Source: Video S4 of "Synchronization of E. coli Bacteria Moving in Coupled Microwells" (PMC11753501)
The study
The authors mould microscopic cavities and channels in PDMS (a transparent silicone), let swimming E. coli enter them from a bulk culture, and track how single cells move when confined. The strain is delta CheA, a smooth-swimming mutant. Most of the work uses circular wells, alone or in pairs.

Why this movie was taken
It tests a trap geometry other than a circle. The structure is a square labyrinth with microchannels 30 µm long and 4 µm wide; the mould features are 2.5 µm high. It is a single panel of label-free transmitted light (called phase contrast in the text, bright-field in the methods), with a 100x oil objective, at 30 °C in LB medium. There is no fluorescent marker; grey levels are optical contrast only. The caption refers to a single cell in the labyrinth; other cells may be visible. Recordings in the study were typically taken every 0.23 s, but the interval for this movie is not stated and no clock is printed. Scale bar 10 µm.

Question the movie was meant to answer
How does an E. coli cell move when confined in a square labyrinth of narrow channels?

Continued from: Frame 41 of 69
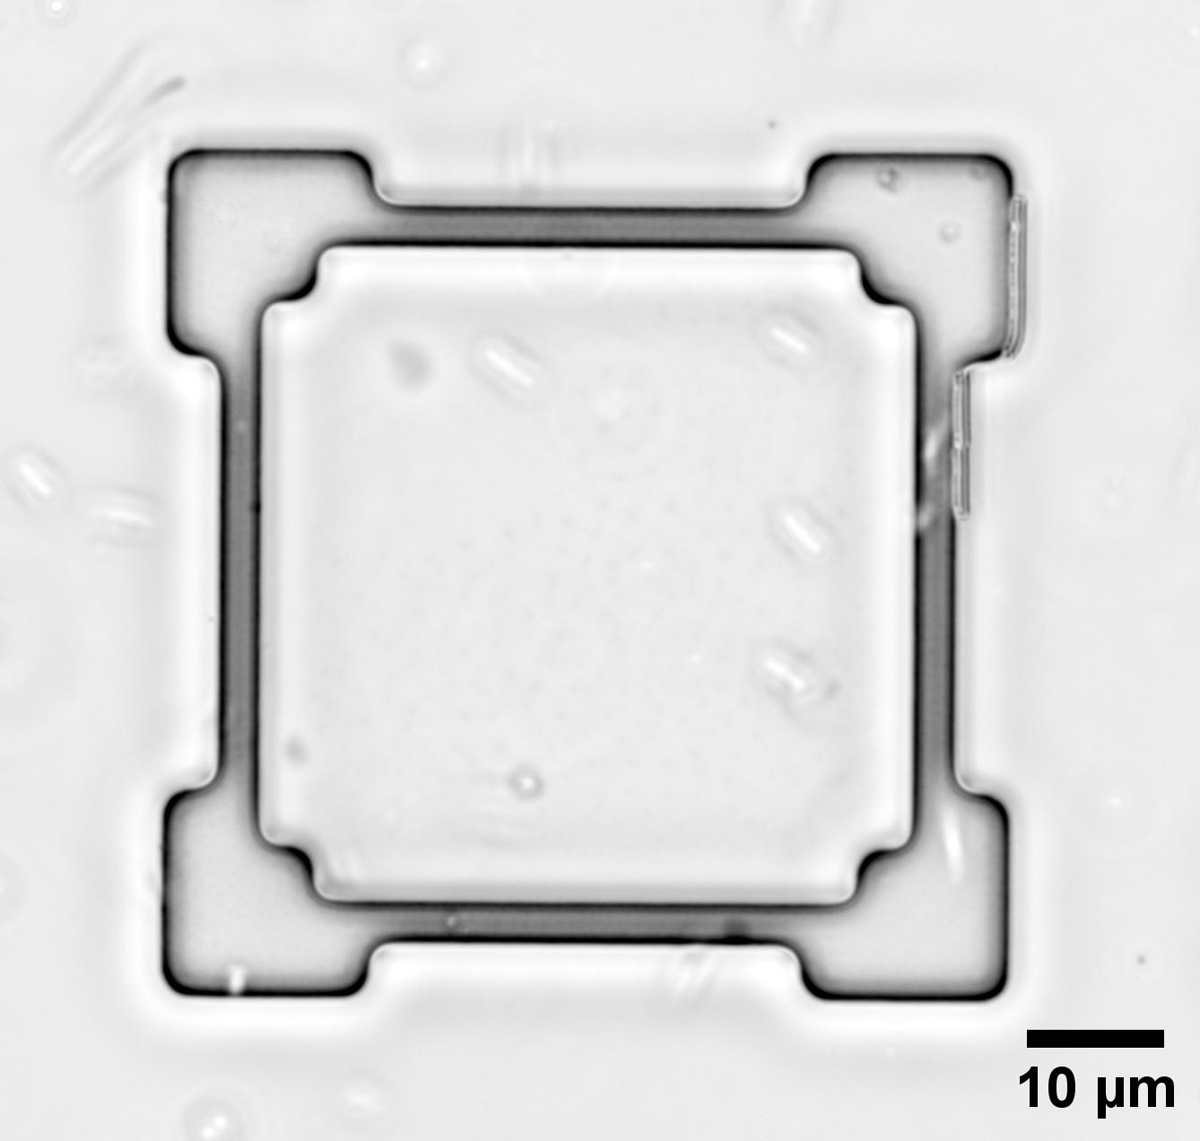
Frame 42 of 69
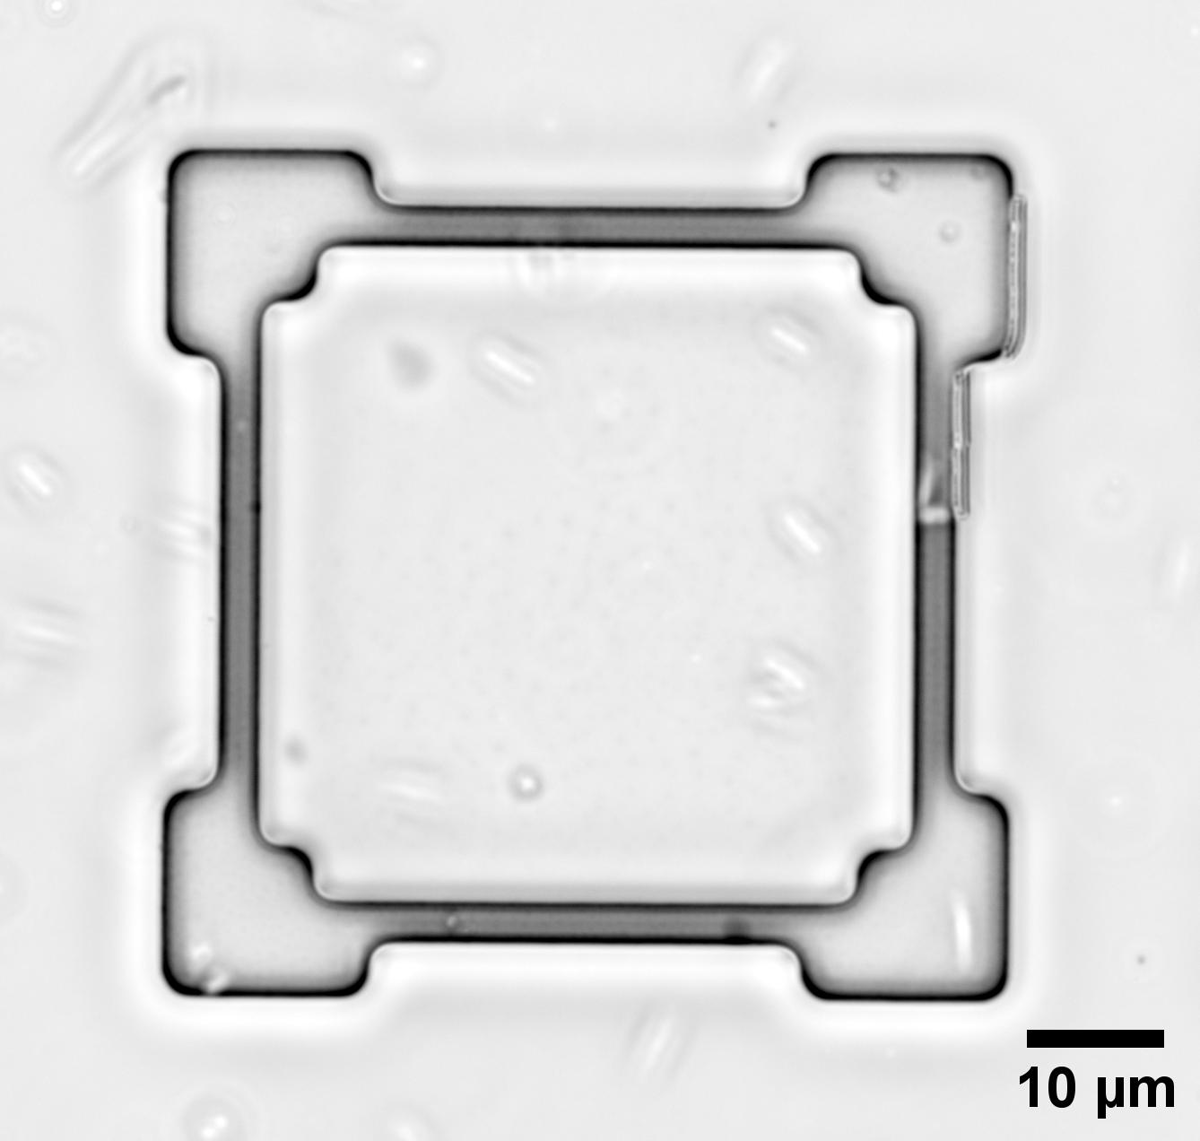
The channel walls guide a smooth swimmer only while they last. The faster cell does not hug the rounded shoulder where the right channel ends but shoots nearly straight into the lower-right chamber, about 3 µm clear of its outer wall. It covers 6–7 µm in one frame, faster than the earlier estimates, so its bundle is probably pushing steadily with less wall drag. It now faces the chamber's end wall.

In the lower-left chamber, the cell that met the wall end-on has swung oblique and shifted only about 1.5 µm toward the outer corner. This is the clockwise side, repeating the pivot-then-slide seen before, with no tumble needed. A fainter rod that crossed the outer wall now lies close beside it.

The slower swimmer advances about 3 µm down the right channel along the island side, nearing a rod that now lies crosswise. That rod probably crosses above the channel, since it seemed to arrive over the island. If it is inside, the channel permits more reorientation than I assumed; one frame cannot decide, nor show a collision.

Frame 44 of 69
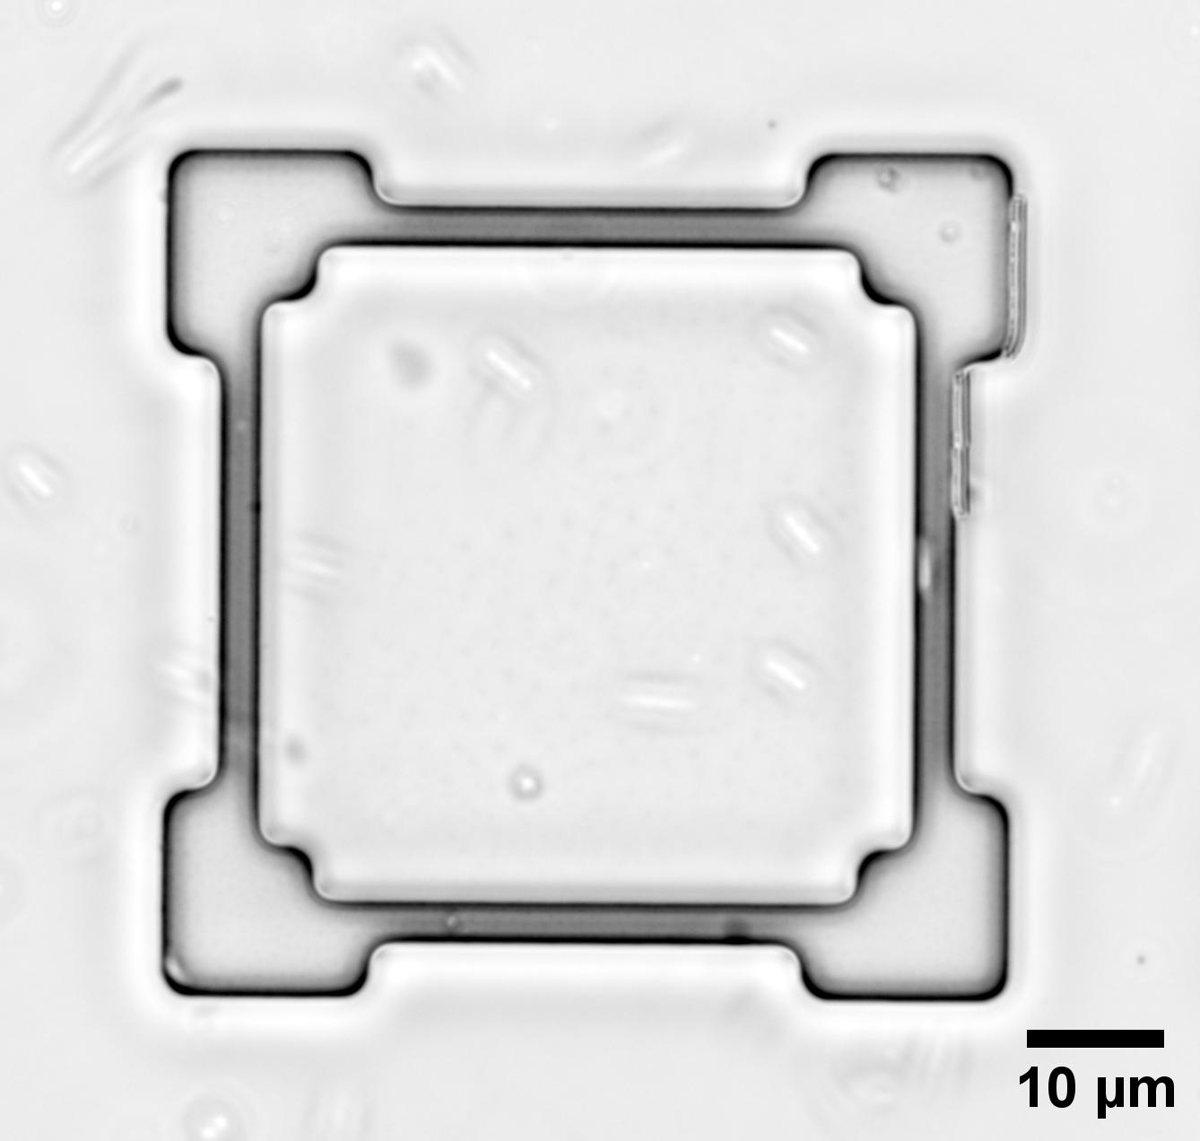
The slower smooth swimmer keeps running clockwise down the right channel, past the point where the crosswise rod lay, without reversing. It stays parallel to the island wall and covers about 3 µm per frame, so any encounter cost it little; the bundle probably pushed steadily throughout.

The crosswise rod drifts outward, shortens against the outer wall and leaves only a faint shadow beyond it, supporting an overhead cell rather than one turning inside the channel. Another blurred rod crosses the left channel onto the island, equally unhindered.

In the lower-left chamber, the end-on cell probably slides clockwise into the rounded corner at only 1–2 µm per frame, much of its thrust pressing into the wall. The second rod overlaps it there and a blurred one then lies beyond the end wall, most simply an overhead swimmer that crossed straight on, although the overlap leaves their identities less than certain.

The faster cell reaches the lower-right end wall slightly tilted, then disappears. The dark edge may hide it, or it may have left the focal plane: faint rods appear just beyond that wall, so it may have gone out as it came in.

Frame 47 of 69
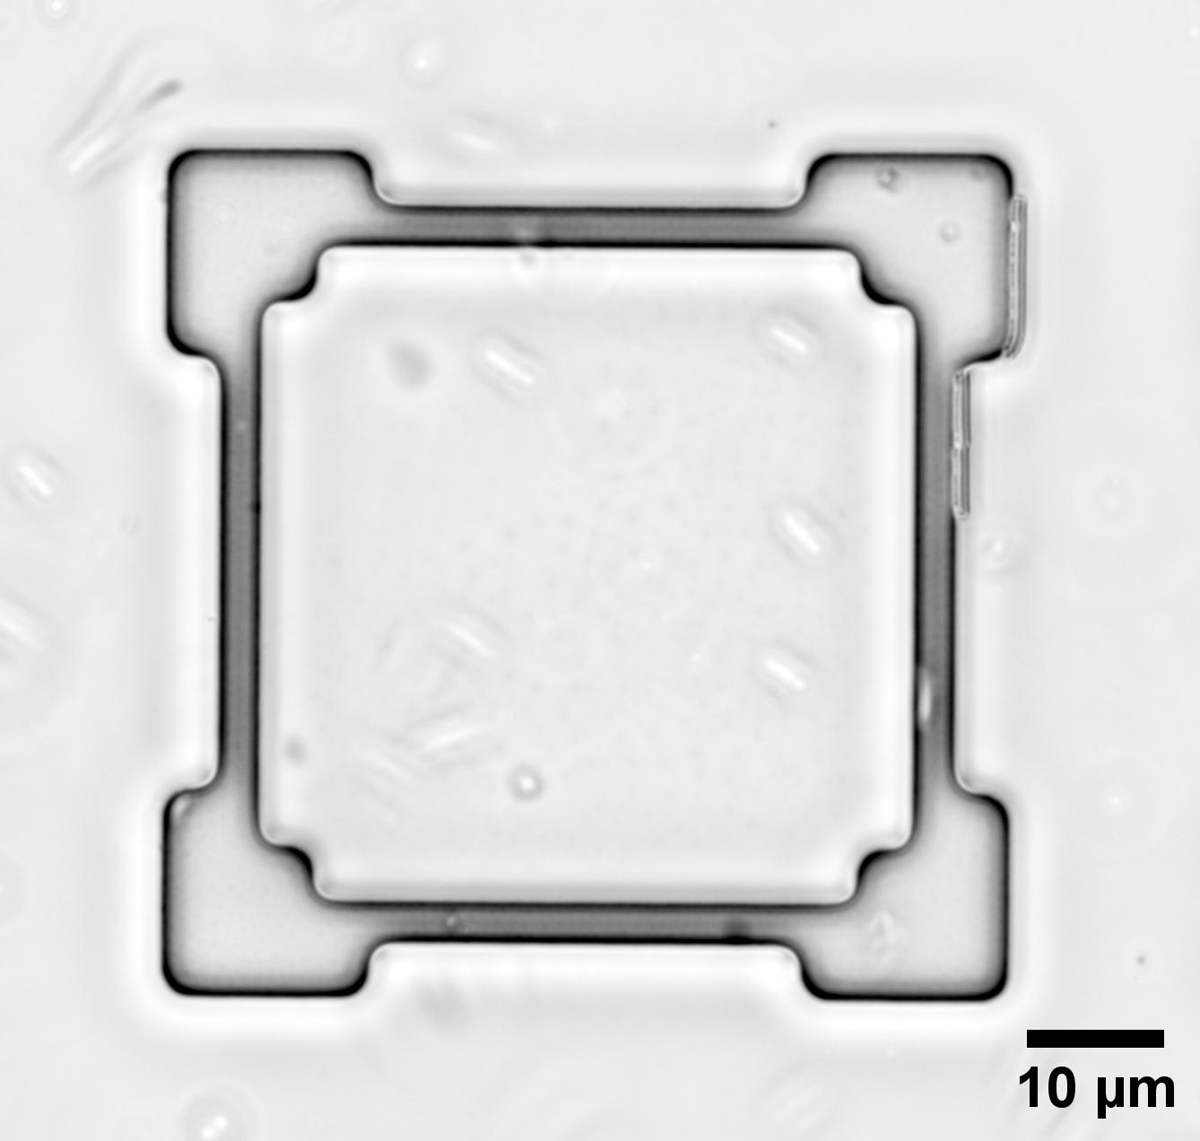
The cell in the lower-left chamber completes its wall-guided turn. It rounds the rounded outer corner, slides up the outer wall toward the left channel, and tilts as it reaches the shoulder. Its advance rises from 1–2 µm per frame to about 3, then 4–5, as its body comes parallel to the wall, and eases slightly at the shoulder. This supports the idea that the bundle kept pushing throughout and that the earlier slowness was thrust spent against the wall. No tumble or reversal is needed, and its heading is clockwise.

The slower swimmer descends most of the remaining right channel at a steady 3.2 µm per frame, still beside the island wall. Here a straight wall holds it longer than the earlier brief contacts did.

A blurred rod passes from beyond the lower-right end wall into that chamber's area, and another crosses the upper channel. Both probably swim above the labyrinth. The first might be the lost faster cell, but its identity remains uncertain.

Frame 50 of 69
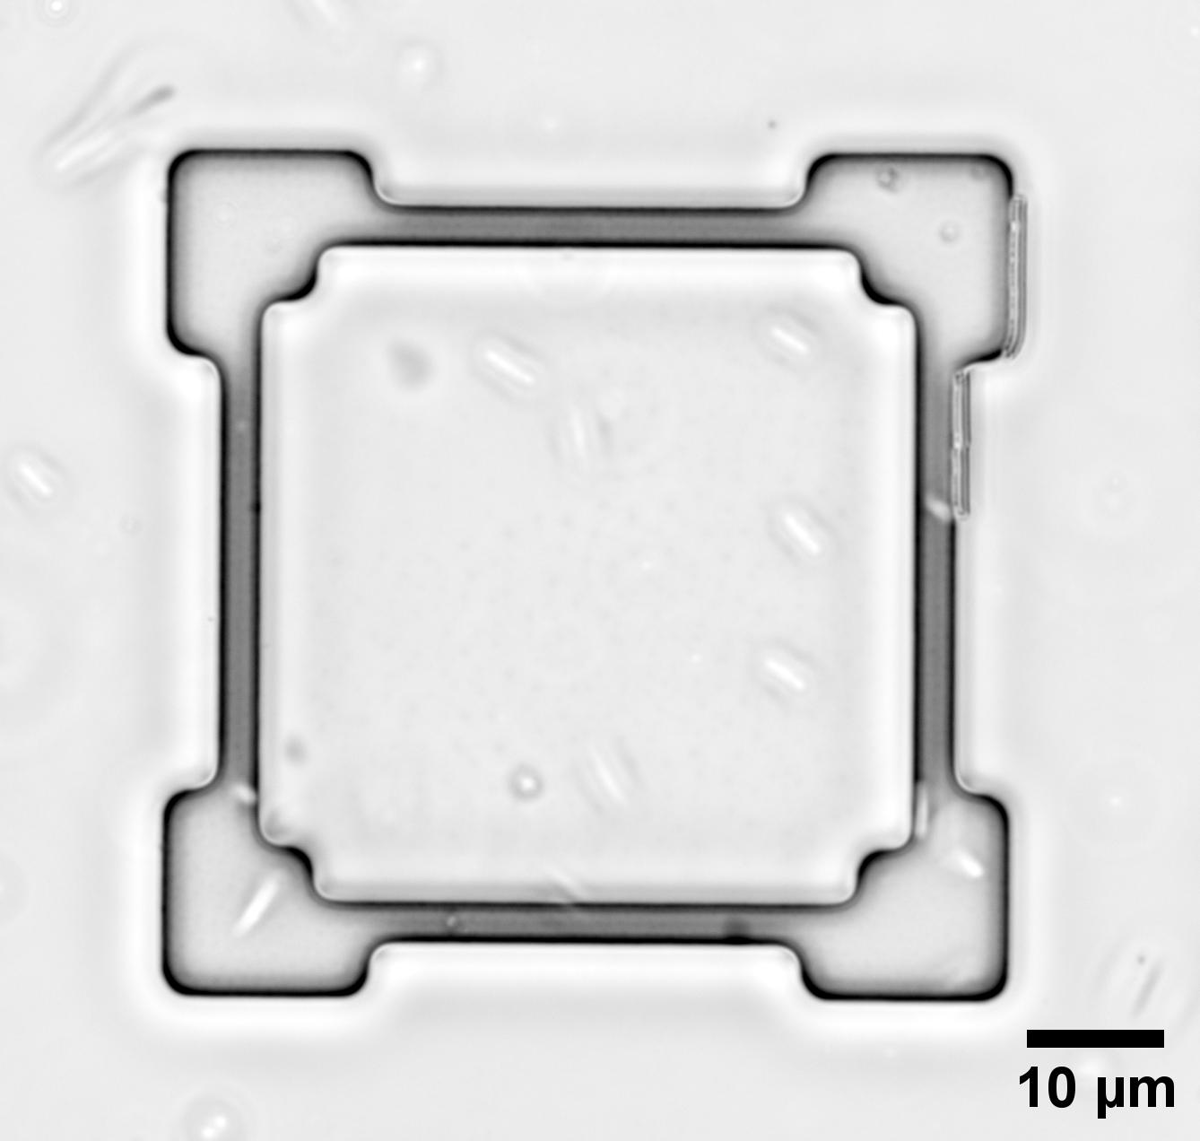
The smooth swimmers are meeting corners that redirect or delay them. The slower one leaves the right channel along the island wall at about 3.4 µm per frame, then advances only about 1.5 µm beside the stepped corner. Another cell has just turned sharply ahead of it. That cell climbs the lower-right chamber, looks bent near the corner, then points toward the outer wall. A near-collision or corner contact probably deflected it and slowed the swimmer, though two overlapping rods could also look bent.

The cell at the lower-left shoulder does not turn cleanly up the left channel. It crosses about 5 µm of the mouth in two frames, then nearly stalls crosswise near the island, probably repeating the head-on pattern. So its clockwise course is not secured.

A blurred rod over the island crosses into the lower-left chamber and sharpens. Just outside the right channel, the defocused cell that had crossed it earlier has lingered as a faint ring; it now probably returns over the outer wall and sharpens obliquely in the channel. This strengthens entry from fluid above, so the circuit is probably not closed.

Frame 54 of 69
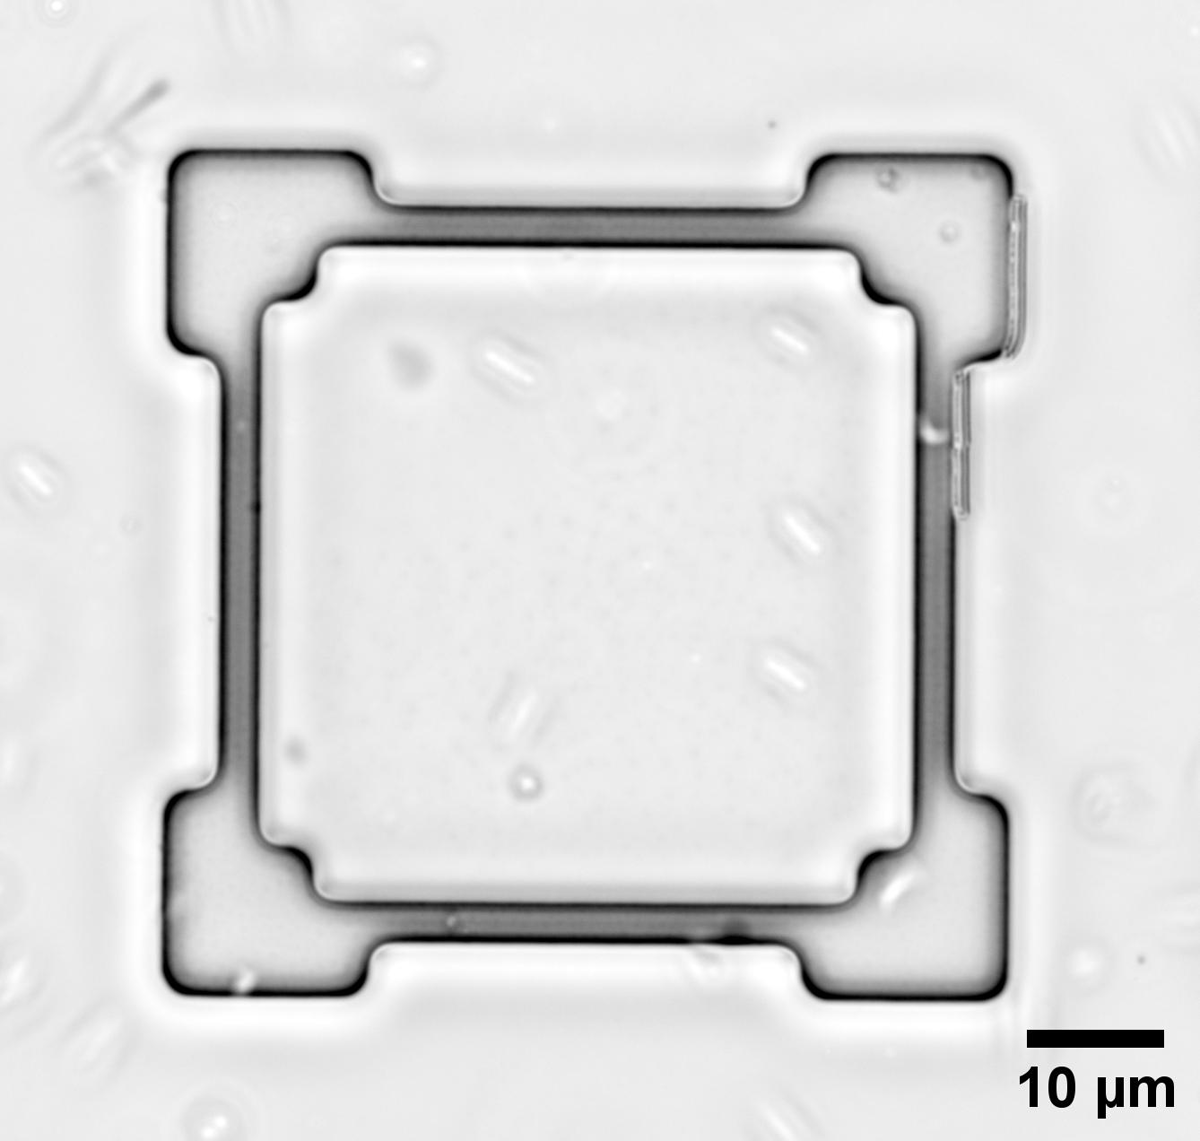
The slower smooth swimmer resumes its run after a stall and makes its third right-hand turn, still clockwise. It barely advances for two frames beside the stepped corner, then covers about 2 and 4 µm, rounding the corner to point obliquely toward the lower channel. The motors probably kept turning while contact blocked the body, until a small rotation freed it.

The cell stalled crosswise at the lower-left mouth loses its clockwise course, most simply by a right-hand turn. Its body swings from crosswise to lengthwise along the island wall, then it runs down the chamber at 4–5 µm per frame and meets the end wall. Pivoting against the wall probably did the work of a tumble. The rod that came in over the island instead reaches the outer corner and blurs beyond it.

In the right channel, the returned cell climbs anticlockwise at only 1–2 µm per frame, aligning lengthwise and then lying nearly crosswise, as if bent or tilted. If it is inside, some reorientation there is possible.

The deflected lower-right cell aligns with the outer wall, and then a blurred rod continues beyond it. It probably crossed over the wall, again suggesting an open circuit.

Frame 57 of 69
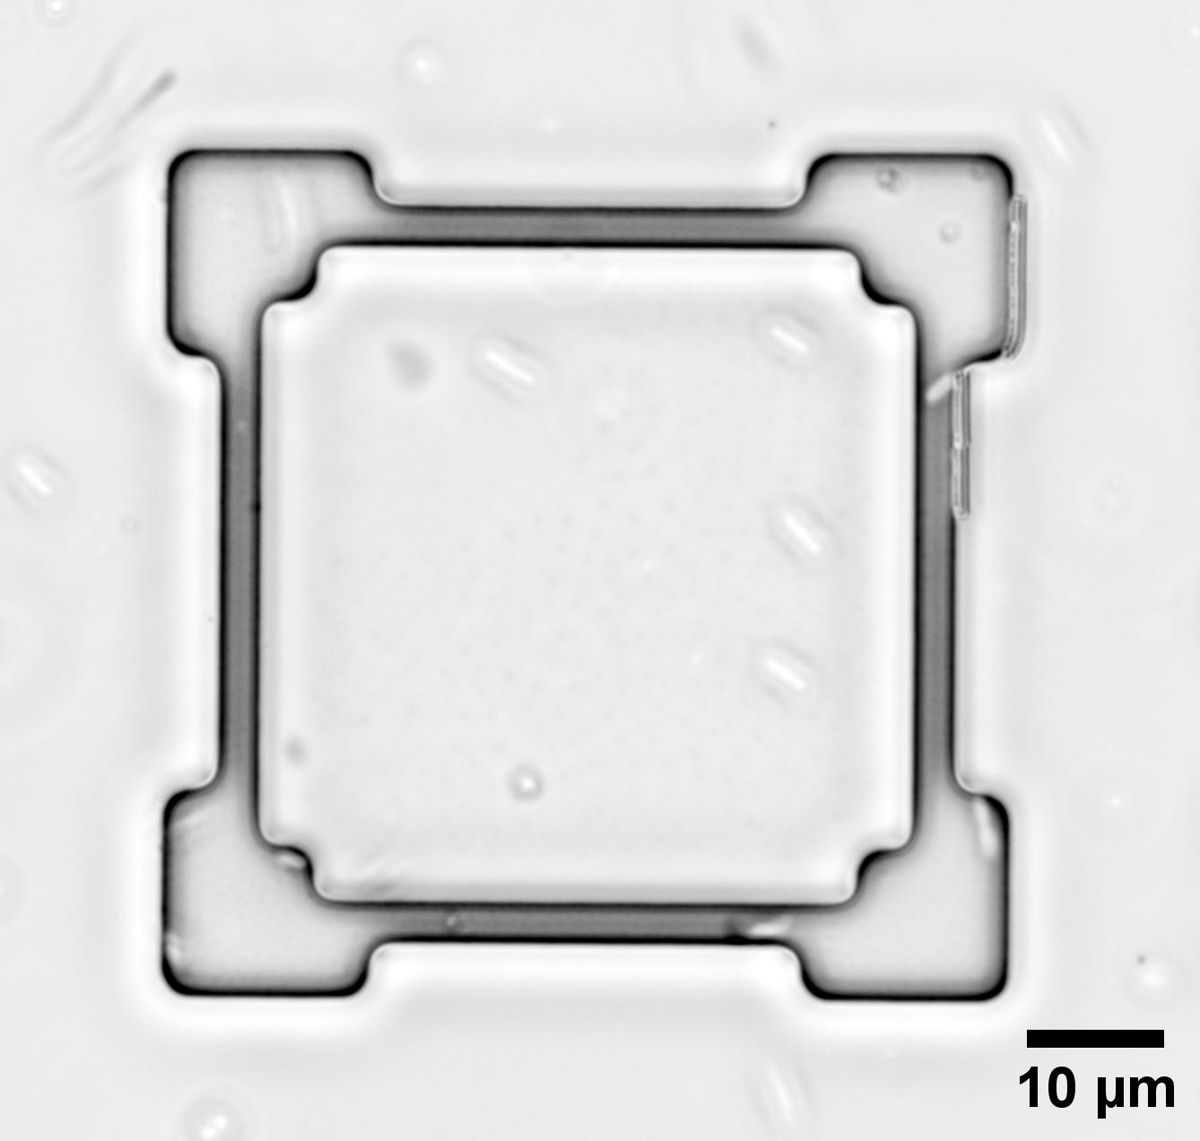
The slower smooth swimmer completes its third corner and enters the lower channel, so it has now linked three sides of the labyrinth clockwise without reversing. It advances 3–4 µm per frame and aligns beside the outer wall; its bundle probably pushes as steadily as before the stall.

In the lower-left chamber, the cell that had turned back to the end wall pivots, slides into the outer corner and starts up the outer wall, slowing to about 2 µm per frame. The head-on encounter therefore only delayed its clockwise course.

A second cell there sharpens after appearing faintly at the outer wall, probably having come from above. It crosses to the island and bends along the stepped corner, toward the lower channel. This is anticlockwise, yet also a right-hand turn, so turning bias alone does not set circuit direction.

The climber in the right channel advances about 3 µm, then stalls obliquely against the outer shoulder for two frames, probably still pushing into it.

